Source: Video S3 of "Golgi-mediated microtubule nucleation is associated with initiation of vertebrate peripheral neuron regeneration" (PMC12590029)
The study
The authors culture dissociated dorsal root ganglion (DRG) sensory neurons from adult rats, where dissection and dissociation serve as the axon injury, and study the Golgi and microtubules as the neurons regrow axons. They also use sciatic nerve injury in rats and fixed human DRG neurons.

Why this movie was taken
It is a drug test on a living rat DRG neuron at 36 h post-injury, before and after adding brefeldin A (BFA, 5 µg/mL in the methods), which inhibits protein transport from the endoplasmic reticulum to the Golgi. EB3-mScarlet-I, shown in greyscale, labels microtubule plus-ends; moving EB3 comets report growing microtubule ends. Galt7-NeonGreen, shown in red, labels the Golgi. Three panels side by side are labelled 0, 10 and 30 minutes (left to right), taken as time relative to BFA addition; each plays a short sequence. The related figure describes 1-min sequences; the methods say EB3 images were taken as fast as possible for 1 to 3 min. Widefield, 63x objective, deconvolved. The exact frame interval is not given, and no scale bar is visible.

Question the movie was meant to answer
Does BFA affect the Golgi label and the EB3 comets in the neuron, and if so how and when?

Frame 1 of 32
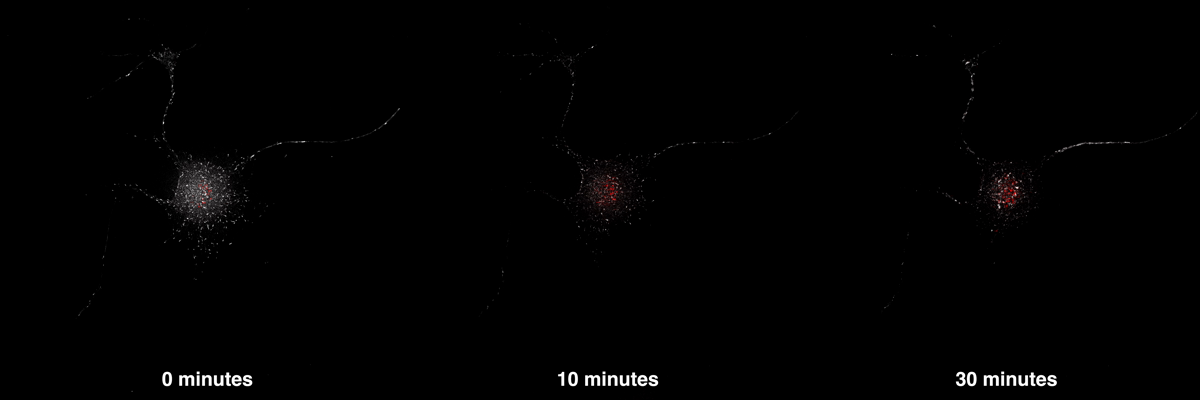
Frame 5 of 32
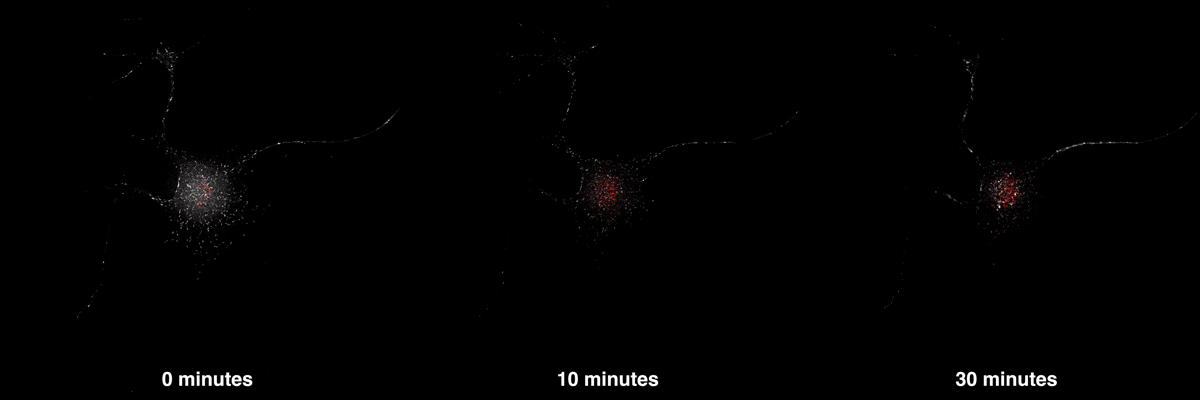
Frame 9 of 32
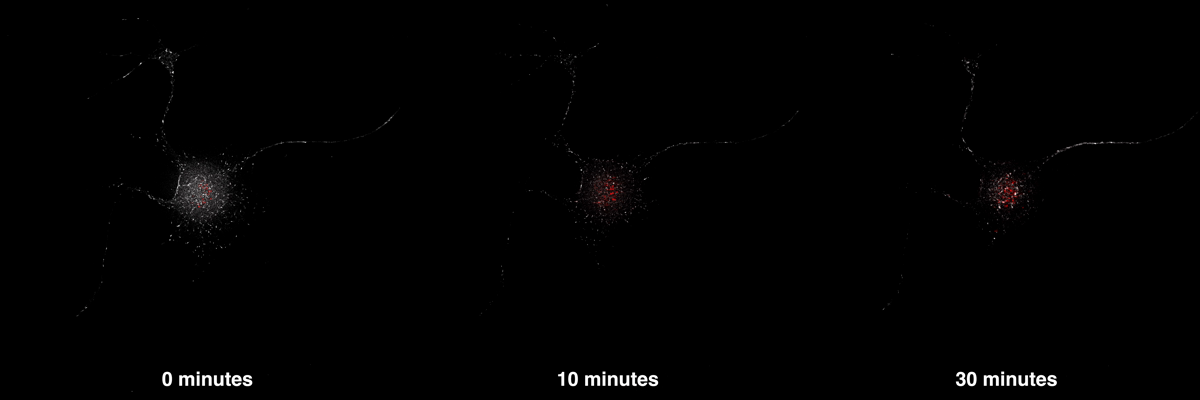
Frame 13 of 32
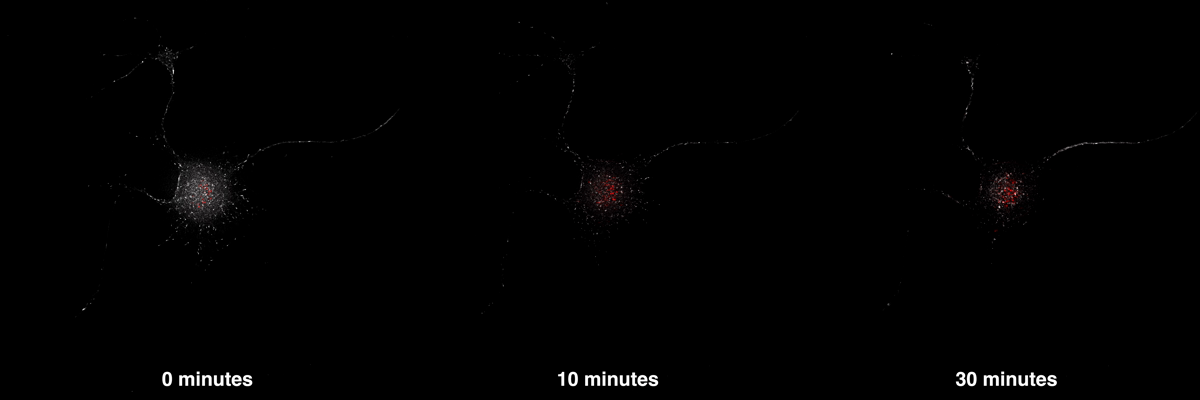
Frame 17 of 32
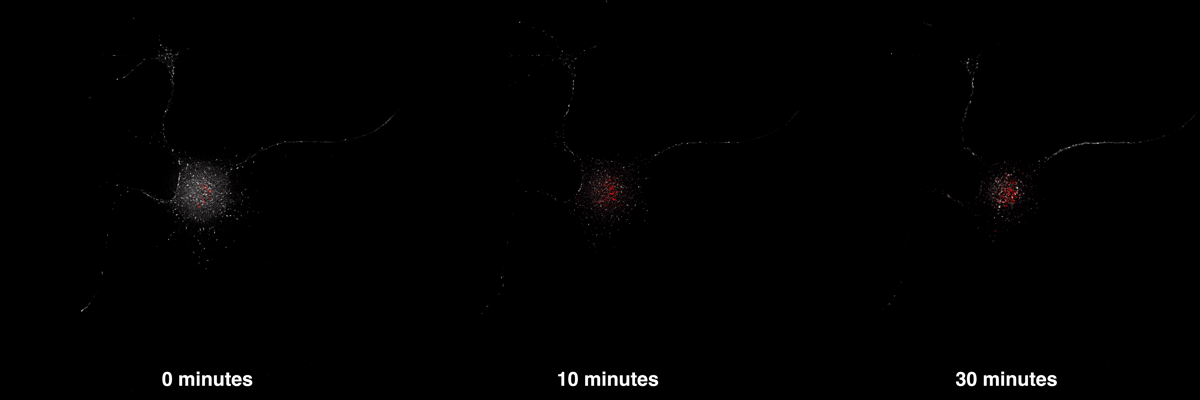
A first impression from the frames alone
Neurite EB3 dips at 10 min and then rebounds in selected processes while the soma stays depleted. Seen: somatic EB3 is low at 10 and 30 min. The neurites dim at 10 min, but at 30 min the upper neurite is near its starting level and one axon stretch is about twice as bright as before the drug (per the notes). The side branch and distal axon stay low. Established: EB3 mainly marks growing caps but also binds the lattice at high concentration. Inference: a pool of EB3 or tubulin freed from the soma may load axonal microtubules, or locally nucleated or rescued axonal microtubules may take over when somatic growth falls. A uniform rescaling or bleaching step cannot raise one stretch and leave its own distal part low. A tilt or focal shift could.

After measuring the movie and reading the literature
Proximal axon brightens while drug dims the soma
In the one nerve cell shown, 30 minutes after a Golgi-disrupting drug the first ~50 µm of the axon carries about twice the displayed EB3 (microtubule-tip protein) signal it had before, while the cell body, far axon and side branch stay dim; there is no vehicle control and focus is unknown, so the cause is untested.

The tests that would give a cause (vehicle series, raw z-stacks, a volume or tubulin marker, a second cell) cannot be run on these files. What follows describes one cell of one.

In it, brefeldin A does not dim EB3 evenly. The cell body and its spread edge lose most signal by 10 minutes and do not recover: soma core 54.7, 16.1, 17.2; lamella 1.73, 0.41, 0.23. The side branch and distal axon stay far below their start. The first ~50 µm of the long axon (about 0.5 µm per pixel, estimated from Fig 4D's scale bar) is 1.7 to 2.4 times brighter at 30 minutes than before drug, in 16 of 16 frames. It is the only one of four traced processes to do so over a long stretch. The upper neurite returns to baseline only in its middle third (9 of 16 frames), and the proximal 10-minute dip is about 20%, within the bleaching of the first clip.

Display scaling alone fails: the proximal axon outshines the distal in 0 of 16 frames before drug and 16 of 16 afterwards. A 40-level hidden offset leaves a 1.6-fold rise. Yet the step from 10 to 30 minutes is less selective than the first reader wrote: 16 of 18 axon bins and 9 of 11 upper-neurite bins rise, so an overall gain change may contribute.

The added signal is mostly steady: the baseline triples. Comets persist in that stretch (9.9, 12.1, 12.7 spots per frame) while lamellar spots fall from 29 to 4.4; upper, side and distal-axon spots also fall. Comet displacement per frame does not rise. Axonal growth taking over is therefore not supported.

Three findings weaken an EB3-loading reading. Structures that hold or gain probably lie higher than those that fall, so a focus or z-range shift fits. The red channel rises with EB3 along the axon (r = 0.93), pointing to focus, volume or crosstalk. And in the untreated cell of Video S2, 11 of 46 small shaft blocks change more than 1.5-fold relative to the median in two minutes, though only one rises that much absolutely.

The paper reports gradual comet loss only. Fig 4D contains this axon and, by eye, a milder proximal emphasis at 30 minutes, unremarked. A tip-to-lattice trade-off of EB proteins in axons is known, as are EB-linked bundles in the proximal axon. I found no report of acute proximal loading after Golgi disruption in my searches. It remains a lead, not a result.

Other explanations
1. Focal or z-range shift, exaggerated by deconvolution and clipping, about 32%. For: structures likely higher (proximal axon, perinuclear core) hold or gain from 10 to 30 min while lamella, growth cone and side branch fall; the red excess rises in the same place. Methods give 0.5 µm z-intervals, not range. Against: no width change; distal axon still resolved. Not excluded.
2. More axoplasm or membrane locally, or a change shared by both channels (including crosstalk or red display gain), about 15%. For: red excess in proximal axon 0.079 to 0.82 while soma is flat 7.2 to 7.1; r = 0.93 with EB3 along the axon. Against: red excess is nearly flat against EB3 pixel by pixel, which may be chroma compression.
3. Spontaneous wandering of bright shaft patches, unrelated to BFA, about 13%. For: 11/46 blocks in untreated S2 change >1.5x relative to the median in 2 min; distal patch at 0 min. Against: only 1/46 rises >1.5x absolutely, and those are small 20-px blocks, not a long stretch.
4. Faster or more numerous axonal growth taking over, about 2% as main cause: spots 9.9 to 12.7 per frame, displacement per frame not higher.
5. Pure rescaling or uniform bleaching: excluded for the proximal/distal inversion. A higher overall gain at 30 min could still add to the broad 10-to-30-min rise.

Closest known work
Nearest, opened: PMC8284659. In fly and frog axons Tau keeps Eb1 off the lattice, so losing Tau shifts Eb1 from tips to lattice. Same: tip/lattice trade-off in axons. Different: genetic loss, no Golgi drug, no proximal-only rise within 30 min. What would be left as new is only the acute, proximal location after Golgi disruption, in one cell.
PMC6839619 (opened): ankyrin-G with EB proteins recruits bundled microtubules; EBs listed among proximal-axon proteins. Same: proximal stretch. Different: no acute loading; hippocampal and COS-7 cells.
PMC7394546 (opened): fly sensory neurons, Golgi-derived microtubules grow preferentially into the axon; no passage on BFA returned.
PMC12876149 (opened): EB3-GFP comets in adult DRG neurites, 0.09 µm/s, high expressers excluded; no BFA passage returned.
PMC4947180 (abstract only): non-centrosomal augmin/γTuRC nucleation organises neuronal microtubules, which makes persisting axonal comets unsurprising.

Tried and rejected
Frame duplication (found; 16 unique frames used). Panel drift (about 1 px). Saturation (none). Uniform gain, offset or bleaching (rejected for the rank inversion only). Narrower profile from sharper focus (not seen; weak test). Red-channel coupling (present, r = 0.93; unresolved). Comet acceleration (not seen). S2 as control (local shaft change exists without drug: 11/46 blocks; too short to match 30 min). BFA GFP movie mmc6: the cell shown has no axon, so swelling cannot be tested. mmc10 viewed; mmc7 opened but not examined; both are listed with GFP-GPI, not EB3, experiments or show no comets.

